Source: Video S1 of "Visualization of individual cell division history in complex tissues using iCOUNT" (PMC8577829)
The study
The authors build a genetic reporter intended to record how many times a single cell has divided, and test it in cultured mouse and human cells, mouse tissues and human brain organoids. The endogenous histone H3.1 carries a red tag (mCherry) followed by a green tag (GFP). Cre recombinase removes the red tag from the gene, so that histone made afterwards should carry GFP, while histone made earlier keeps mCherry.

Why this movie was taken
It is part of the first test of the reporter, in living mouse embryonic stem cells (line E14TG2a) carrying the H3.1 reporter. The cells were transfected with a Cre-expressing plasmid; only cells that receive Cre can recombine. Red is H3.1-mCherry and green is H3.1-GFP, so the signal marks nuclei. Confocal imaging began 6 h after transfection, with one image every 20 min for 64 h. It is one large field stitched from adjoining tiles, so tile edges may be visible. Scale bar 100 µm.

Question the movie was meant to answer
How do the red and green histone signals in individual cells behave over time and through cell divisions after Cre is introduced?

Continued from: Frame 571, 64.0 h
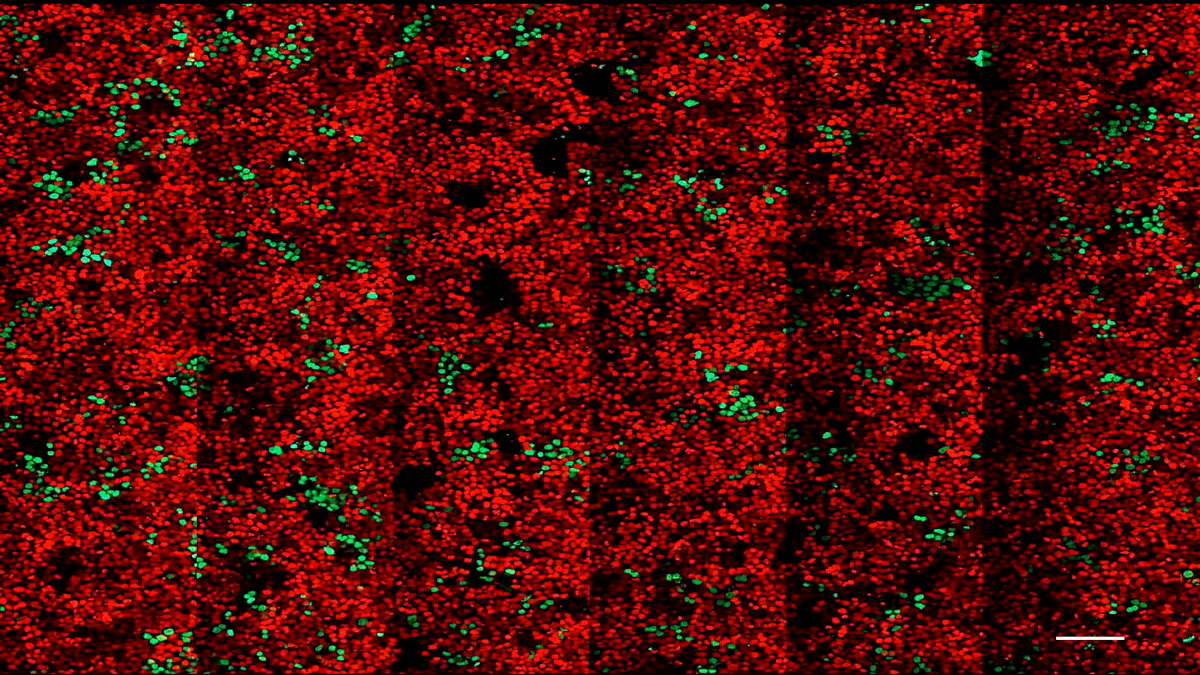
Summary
Histone H3.1 made before Cre carries mCherry; after recombination, new H3.1 carries GFP, so chromatin records a switch from old to new histone. At 0 h nuclei carry only mCherry. H3.1-GFP appears in a minority from about 3 h into imaging, and the staggered rise probably reflects when each cell made Cre and entered S phase. By 8.4–16.5 h recombined cells divide and their daughters carry both tags. In three clones followed through division (13–21 h), summed mCherry stays nearly constant while GFP climbs, so old histone is shared out and not renewed. By 32 h most recombined nuclei look GFP-dominated. Unrecombined cells also multiply but keep mCherry because their gene still supplies it. Visible GFP nuclei peak near 39 h and fall by about a fifth by 64 h as the culture becomes a crowded sheet. Some clones still divide as late as 52–60 h while others lose cells, and surviving clones stay GFP-dominated, consistent with a permanent gene edit.

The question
The movie answers much of it. H3.1-GFP rises after Cre (3–16.5 h), mixed nuclei become GFP-dominated (16.5–40 h), and recombined clones do not regain mCherry (48–64 h). Three pairs give the clearest view of divisions: when two nuclei became four, the clone's summed mCherry stayed at about 95–100% of its earlier value, so each nucleus kept roughly half, while summed GFP rose 1.4- to 1.7-fold. Over 10–25 h, mCherry outside GFP nuclei nearly tripled, so the flat totals reflect lost renewal, not general fading. This agrees with equal sharing of parental H3.1 measured in other work [PMC9076889]. It remains an estimate from three clones, one optical plane and display intensities. GFP loading shifts the colour balance before mitosis, so only mCherry can count divisions, and after about 32 h crowding, focus and the detection limit obscure it.

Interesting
1. Some early GFP nuclei (8.4–11.5 h) already show little mCherry. Those that could be followed back mostly began dimmer than average, and the near-constant totals in three clones argue against rapid loss. Many were too dim to follow, and H3.1 does exchange at some regions in mouse stem cells [PMC10293259]. A dim start is likelier; confidence is moderate to high. Measuring mCherry after Cre in cell-cycle-arrested cells would separate these.

2. Starting mCherry varies more than twofold between nuclei, and differences persist in unrecombined cells. This could reflect cell-cycle state, H3.1 expression, reporter allele number or focal depth. The variation is clear, its cause uncertain. Flow cytometry with DNA stain, and regrowth of sorted bright and dim cells, would test it.

3. Visible GFP nuclei decline after about 40 h while mCherry nuclei do not. Some recombined cells condense but stay as single lobed nuclei (20–32 h), and others condense and break up (41–44 h, 61–63 h), although several clones divide normally. Recombined cells might be outcompeted or harmed by Cre or transfection; GFP bleaching, crowding and loss from focus are alternatives. Confidence is low. Z-stacks, an apoptosis reporter, and mixed cultures of sorted recombined and unrecombined cells, with a Cre-only control, would test it.

